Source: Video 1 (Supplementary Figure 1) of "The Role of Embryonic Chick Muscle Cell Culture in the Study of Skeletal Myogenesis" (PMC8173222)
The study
A review of primary cultures from embryonic chick breast (pectoral) muscle as a model of skeletal muscle formation, with a culture protocol and a survey of the literature. In the protocol, muscle from 11-day embryos is dissociated into single cells and plated on collagen. The cultures contain myoblasts and fibroblasts; in phase contrast, the paper describes single myoblasts as bipolar with two processes, and fibroblasts as triangular or irregular with a granular cytoplasm.

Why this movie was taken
It illustrates the behaviour of myoblasts in a 24-h culture. It is a single-panel, greyscale time-lapse that looks like phase contrast; no drug treatment or genetic change is stated. A small magenta patch is visible in the first and last frames; neither caption nor text explains it, so what it marks is unknown. Frame interval, total duration and scale are not given, and no clock or scale bar is visible in the two frames seen.

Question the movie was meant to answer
How do neighbouring myoblasts move, change shape and contact one another over time, do any of them join, and if so, in what arrangement?

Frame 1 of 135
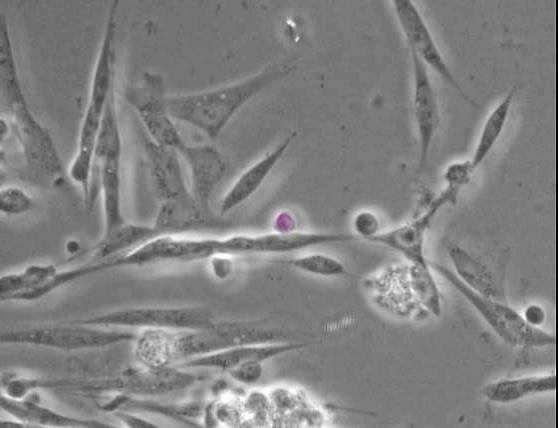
This is a primary culture of embryonic chick breast muscle, in which mononucleated myoblasts crawl over the substrate, probe their neighbours with their two processes, align and adhere. From other work, myoblasts that leave the cell cycle recognise one another through adhesion molecules such as cadherins, remodel cortical actin at the contact and merge membranes, building multinucleated myotubes. The movie asks whether these neighbours do so, and in what arrangement.

At the start the population is already polarised and partly aligned. Many cells are slim, bipolar spindles typical of myoblasts; some remain solitary, while others lie in parallel bundles. Flatter, triangular or irregular cells among them are probably fibroblasts. Across the middle, elongated cells form a long, thin strand that reaches a branched cell, suggesting end-to-end contact. Its thickened stretches could be separate cell bodies or a young myotube: phase contrast does not resolve whether membranes are continuous, and I cannot count nuclei reliably.

Small round cells resting on or beside the strand, including the tinted one, are weakly spread; they could be unattached myoblasts, dividing cells or dying cells. The bright, granular clumps are probably degenerating cells. No fusion can be claimed from a single frame.

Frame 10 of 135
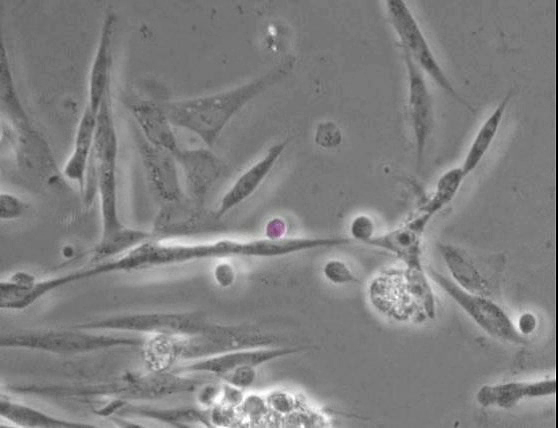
The myoblasts are remodelling their processes much faster than their contacts: neighbours retract, extend and re-shape while the long strand holds together. Just below the strand, a small bipolar cell withdraws the long process on one side early in the interval and ends up compact, with a short point at its opposite end. Its body also shifts away from the lost process, so this is probably actomyosin-driven rear retraction during crawling, though loss of adhesion before division or death would look similar.

On the branched cell's upper arm, the knob-like cell lengthens to lie in line between that arm and the spindle beyond, strengthening the end-to-end arrangement. Near the right edge, a bipolar cell pulls in the long process that ran out of view past a round cell, but still ends in a short point beside it.

The tinted cell stays round on the strand, with no sign of spreading or merging. A round cell that appears abruptly in open space probably drifted in. No fusion is demonstrated.

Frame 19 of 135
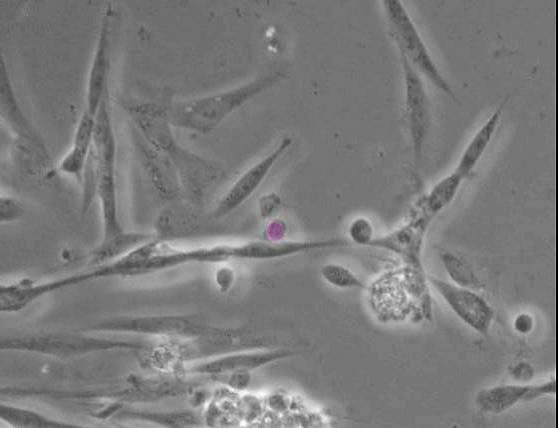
The myoblasts are still exploring and re-forming their processes while the main strand stays intact. Below it, the small cell that had become compact extends a tapered process toward the granular clump and regains a spindle shape, which favours crawling and repolarisation over the death or division I left open. On the branched cell's upper arm, the knob-like cell becomes a smooth spindle in line with the one beyond, strengthening their end-to-end alignment; a visible constriction remains between them, so adhesion explains this as well as fusion would.

To the lower right, a bipolar cell withdraws its distal process and ends up blunt, opening a gap from the round cell beside it. The large flat cell, probably a fibroblast, also pulls in its lower corner.

The round cell in open space travels stepwise to the tinted cell, its outline changing, so it may be crawling rather than drifting as I suggested. The two touch or nearly touch but remain distinct. No fusion is evident.

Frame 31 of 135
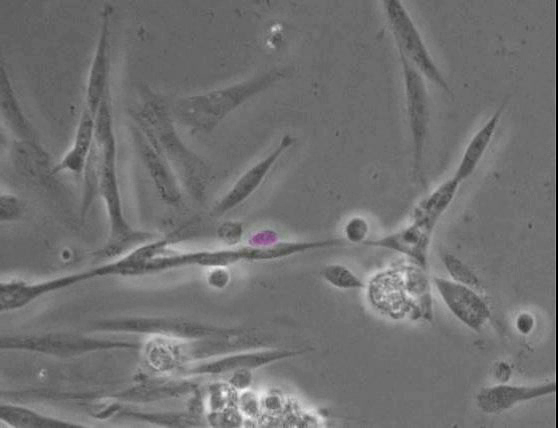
The tinted cell now begins to polarise along its neighbour: by mid-interval it changes from round to oval, with its long axis parallel to the strand, then shortens and lengthens again. This pulsing suggests cortical contraction competing with weak, contact-guided spreading. The cell settles closer to the strand but keeps a distinct outline, so it has aligned without demonstrable fusion.

The mobile round cell rounds its flank and comes to rest beside the strand, with a narrow gap between the two. Their contact was therefore transient or only apparent. Below the strand, another small cell withdraws its short tail early, then alternates between oval and round, so losing a process does not by itself signal commitment to fusion.

A fine line now links the central spindle's lower tip to the strand's side branch. It could be a new exploratory process or the retracting edge of the flat cell there. The strand and the constricted joint on the branched cell's arm persist, consistent with stable adhesion.

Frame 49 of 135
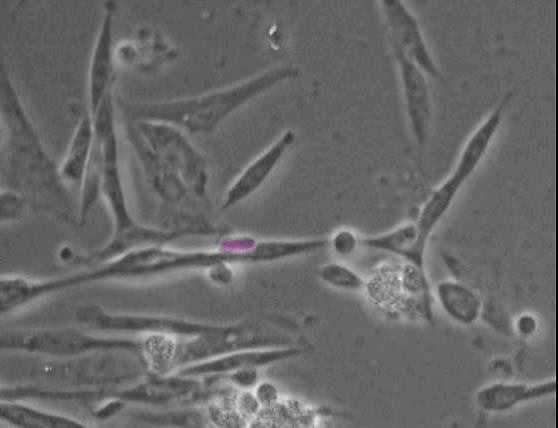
The tinted cell is now crawling along the strand while using it as a guide. It moves toward the strand's side branch, pulses between oval and compact, then finishes longer and flatter along the strand than before. Alternating cortical contraction and adhesion-led spreading would explain this; its outline remains separate, so side-by-side alignment has advanced without demonstrable fusion.

The granular round cell beside it first becomes angular, then gives way to a flat, dark patch along the side branch, pressed against the tinted cell's rear and hard to see by the end. It has probably spread onto the side branch; a focus change at that moment leaves slipping under a neighbour possible, and nothing shows it fusing. Another round cell settles over the thin bridge to the branched cell, and the one below the strand finally flattens.

The central spindle's fine link is gone and its tip is free, so that contact was transient. The branched cell's upper arm now looks smoother, without its clear constriction; tighter adhesion, fusion or the refocus could explain this.

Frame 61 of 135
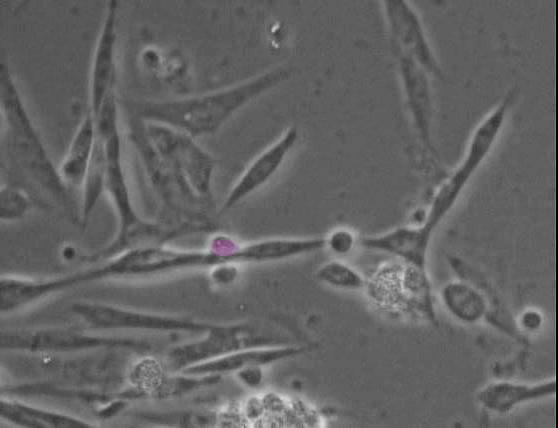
The tinted cell retreats from its aligned, flattened state. It bunches up, lengthens again along the strand, then late in the interval becomes compact and nearly round, ending nearer the side branch. Its brighter halo suggests that it stands taller, so cortical contraction has probably outpaced adhesion. Alignment is thus reversible and has not led to visible fusion. The cell below the strand keeps changing shape too, so the flattening I noted was not final.

Contacts change around the branched cell. The spindle above already reached its upper arm with a faint, irregular process, which now becomes thicker and clearer. A dark spot at the edge of the fork gives way to a small, haloed round body standing beside it, and the bumps along the arm become more distinct; these could be protrusions, small cells or debris. A narrowed waist persists farther along the arm, arguing against reading its earlier smoothness as fusion.

Behind the oval cell, a flat neighbour extends a thin process past the solitary round cell, probably exploratory. The long strand holds.

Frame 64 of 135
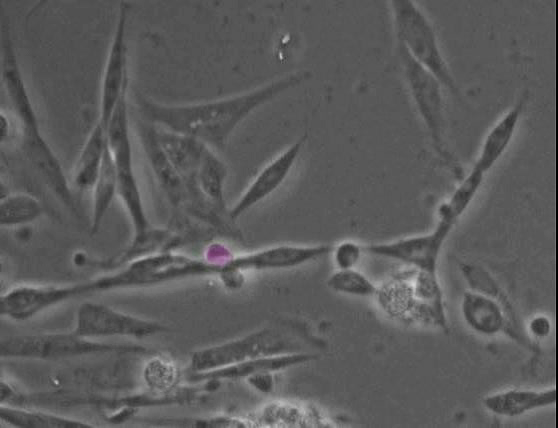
The clearest change is in the parallel bundle below the strand, where a long spindle loses its tapering process and becomes a broad, blunt wedge. Its flat neighbour is left more angular, with open substrate between them. Loss of adhesion followed by actomyosin contraction probably explains this, showing that even aligned cells can separate. The whole field also shifts over these few frames, so a recording gap is possible and the apparent speed is unreliable.

The tinted cell is rounder and has moved along the strand toward the side branch, still with a distinct outline. The small cell opposite now touches the strand's underside, suggesting adhesion, without visible merging.

On the branched cell's arm, a sharp waist again separates the outer spindle from the inner segment, favouring cells adhering end to end over a completed fusion. The small body from the fork now sits farther up the arm, near the retained tip of the spindle above. The long strand persists.

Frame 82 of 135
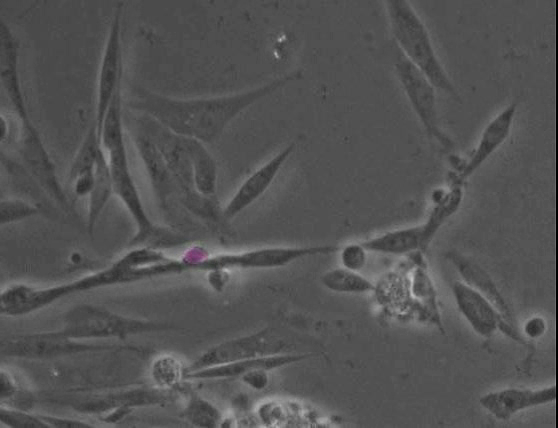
The myoblasts are testing and loosening contacts rather than consolidating them. On the branched cell's arm, the inner segment shortens and thickens, while its joint with the outer spindle thins to a narrow, beaded neck late in the interval. Actomyosin tension pulling on an adhesive contact would explain this. It strengthens the case that these are separate cells, although a thin bridge remains.

The tinted cell crawls a little farther along the strand toward the side branch, alternating between compact and oval and ending as a small lens along the strand. Its outline stays distinct, so prolonged contact has not produced visible fusion. The small cell opposite becomes pointed but stays attached to the underside.

Elsewhere, polarity returns. The oval cell elongates beside its flat neighbour, favouring side-by-side alignment. In the bundle, the blunt wedge thins and spreads again, and a blunt-ended cell tapers until its tip meets its partner's beside the granular cell. The separation I noted earlier was thus part of reversible remodelling.

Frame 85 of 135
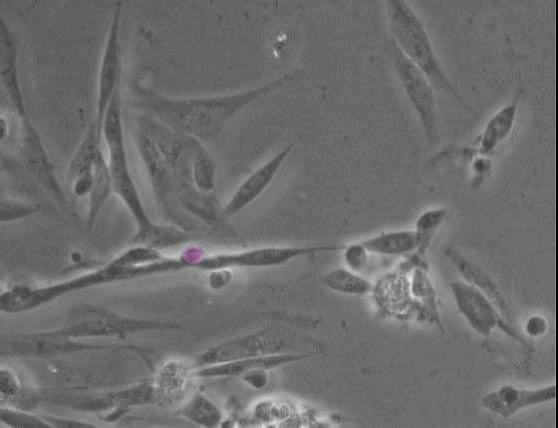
The end-to-end chain on the branched cell's arm has come apart, so that contact was reversible adhesion. The inner segment is now a short oval against the branched cell, while the outer spindle is left across open substrate with small rounded bodies at its freed end. Both sides have drawn back from the break, so tension from actomyosin contraction and crawling probably exceeded the adhesion. The break falls between two consecutive recorded images, where brightness also jumps, so recording may have paused and the speed of the recoil is unknown. The clean separation argues against the fusion I had left open when the arm looked smooth, although it could also be a thin cytoplasmic bridge breaking.

The spindle above the arm loses its contact too, its tip ending short of a thin process now trailing from the outer cell's base. That process may be a fresh protrusion or a remnant of the old link.

The tinted cell shortens from a lens to a rounder shape on the strand. The cell opposite loses its point and the narrow stalk that joined it to the underside, leaving a bright gap. The long strand persists, so contacts differ in durability.

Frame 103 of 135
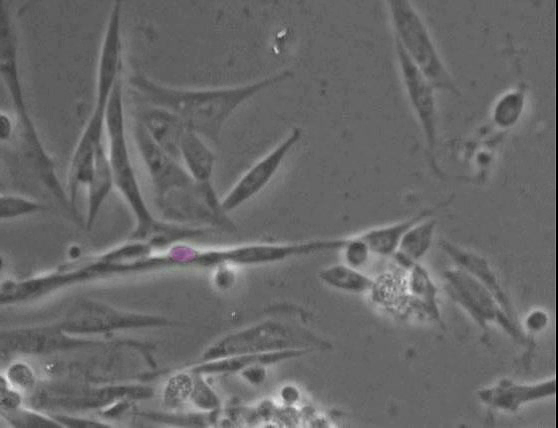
Cells that lost their partners are rounding up or searching again, while side-by-side alignment persists. The outer spindle freed from the branched cell's arm shortens progressively into a compact, haloed oval and leaves the small bodies at its old end behind; most pale, but one stays round and haloed. Actomyosin contraction with failing adhesion probably drives this; death or preparation for division remains possible. Nearby, the spindle above extends a thin process toward them.

At the branched cell, the recoiled inner segment spreads into a wedge with a bright border against its neighbour, and a fine process extends past it toward open substrate. The strand's tip meets this group through a thicker link, probably stronger end-to-end adhesion. In the bundle, the granular cell slides off early and exposes a thin tip-to-tip contact between two spindles.

The tinted cell becomes lower, then ends as a bulging lens along the strand, edging toward the side branch with its outline intact. The cell opposite rounds up with a bright gap between it and the strand, so that contact was temporary. From mid-interval the side branch shows a separate edge and a tapering tail, suggesting parallel cells there rather than one branching myotube, although focus may contribute. No fusion is evident.

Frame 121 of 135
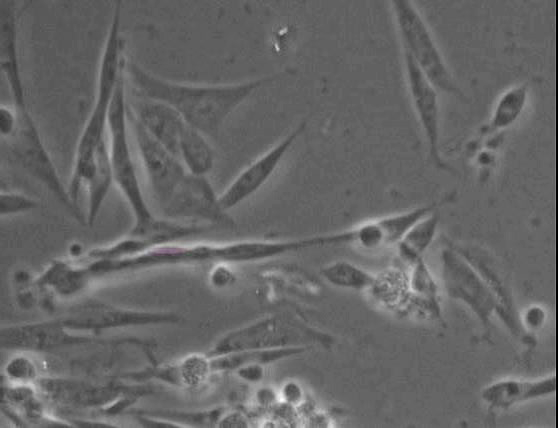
The long strand, until now the most stable structure, lets go at the end opposite the branched cell. That end ran out of view; it first thickens, then draws back into a broad, ragged knob with small bodies scattered beyond it. Lost adhesion followed by actomyosin recoil probably explains this, though the jagged edge could also be a ruffling front. The strand's other tip stays attached, and the round cell there climbs onto that junction.

The tinted cell drops abruptly at the start from a bulging lens to a low profile, then thins more gradually to a sliver along the strand, moving a little toward the side branch. This is its closest side-by-side apposition so far, consistent with stronger adhesion or the approach to fusion. Its outline is now hard to follow, but the tint cannot show whether membranes have merged, so fusion remains unproven.

The freed outer spindle regains tapered ends and reaches toward the small bodies, weakening the death or division I left open. In the bundle, the granular cell climbs back over the joint between the two spindles and becomes rounder, as the wedge-shaped neighbour beside it disappears from that place.

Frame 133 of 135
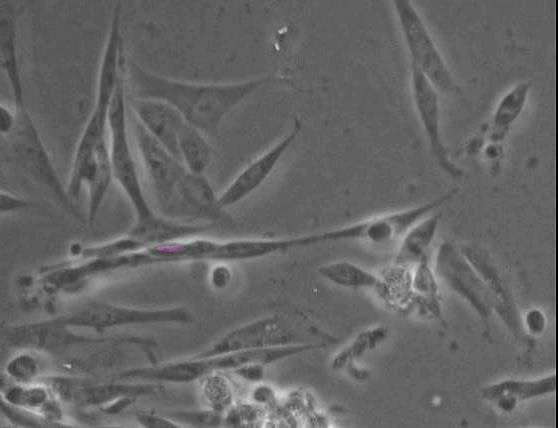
The myoblasts are tightening contacts both along and at the ends of their neighbours. The tinted cell stops thinning and forms a short lens, but it now lies inside the strand's contour instead of on its bright edge. This is the strongest hint of side-by-side joining so far; close adhesion or overlap remains possible, because membrane continuity cannot be seen.

At the branched end, the round cell becomes more oval and nestles under the strand's upper edge, but a bright rim still separates it from the strand's tip and from the wedge beyond, so it has lodged there without visible merging. Beyond it, the strand lengthens into a fine taper while the spindle above reaches toward that tip, leaving a small gap. The opposite, recoiled end stays knobbed, then thins and re-extends late, favouring repolarisation after detachment.

In the bundle, the granular cell slides out again from between two spindles, which now form one long outline. Their tips had already met when it last moved aside, so renewed end-to-end contact explains this as well as fusion would. The ragged body beside their tip is probably drifting debris that settles there, then separates, not a protrusion.

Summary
Chick myoblasts crawl, extend and retract processes, and test neighbours through adhesions pulled on by cell contractility. In other work, sustained recognition precedes actin remodelling and membrane fusion. No clock or interval is given, so times are frame numbers; each image is held for three frames, so only 45 moments were recorded.

At frame 1 the cells were already polarised; a long strand reached a branched cell, and the tinted cell sat round upon it. By frame 31 that cell was oval along the strand. It then crawled toward the side branch, pulsing between long and compact, and was round again at frame 64. Between frames 82 and 85, one image step that may span a recording pause, the thin neck in the branched cell's chain broke and its partners drew back. The freed outer spindle rounded up by 103 and regained tapered ends by 121.

Between 103 and 121 the strand's opposite end detached and retracted. Meanwhile the tinted cell dropped abruptly to a low profile between 103 and 106, thinned to a sliver, and lay within the strand's contour by 133. At the other end, the strand and the former branched cell's body formed one tapering outline, with a round cell lodged beneath it.

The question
The movie answers this partly. It clearly shows how neighbours move, change shape and make reversible contacts: side-by-side alignment (31), end-to-end chaining (64) and separation (85). Joining is suggested but not proven. The best candidate is the tinted cell, which ends inside the strand's outline (106 to 133), implying a side-by-side arrangement. End-to-end candidates are weaker: the strand with the former branched cell's body, and two bundle spindles forming one outline (133) after their tips had already met at 91. The round cell below the strand touched it until 82 but was separated by a bright gap from 85 on, so contact alone was insufficient. Phase contrast cannot show membrane or cytoplasmic continuity. The tint's meaning is unknown and its edge does not always match the cell's. Close adhesion or overlap therefore remains possible.

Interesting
First, the tinted cell alternates between rounding and lengthening before it flattens onto the strand. Contractility may have to fall before stable apposition. The pulsing is clear, but its role is a guess. In mouse C2C12 cells, fusion is favoured by a transient early fall in membrane tension and fails when early tension is kept high (PMC7613732), which is compatible. However, myosin II inhibition disrupts alignment and shortens myotubes in primary myoblast cultures (PMC13594122), so lower contractility need not simply help. Live actin and myosin reporters, with brief, mild blebbistatin treatment, could test this.

Second, the end-to-end chain thinned and broke while the tinted cell stayed against the strand's flank. End contacts may bear more pulling force, making side contacts safer for fusion. Confidence is low, from so few pairs, and the side contact below the strand was also lost. Scoring contact lifetimes in many cells, with traction-force and cadherin imaging, would test it.

Third, the strand lost its far end by 121, while its branched end formed a smoother outline and longer taper by 133. The strand may be one mechanically connected unit redistributing tension, or these may be independent events. Confidence is low. Laser cutting one end, with membrane and nuclear labels or dye transfer, would test both coupling and fusion.

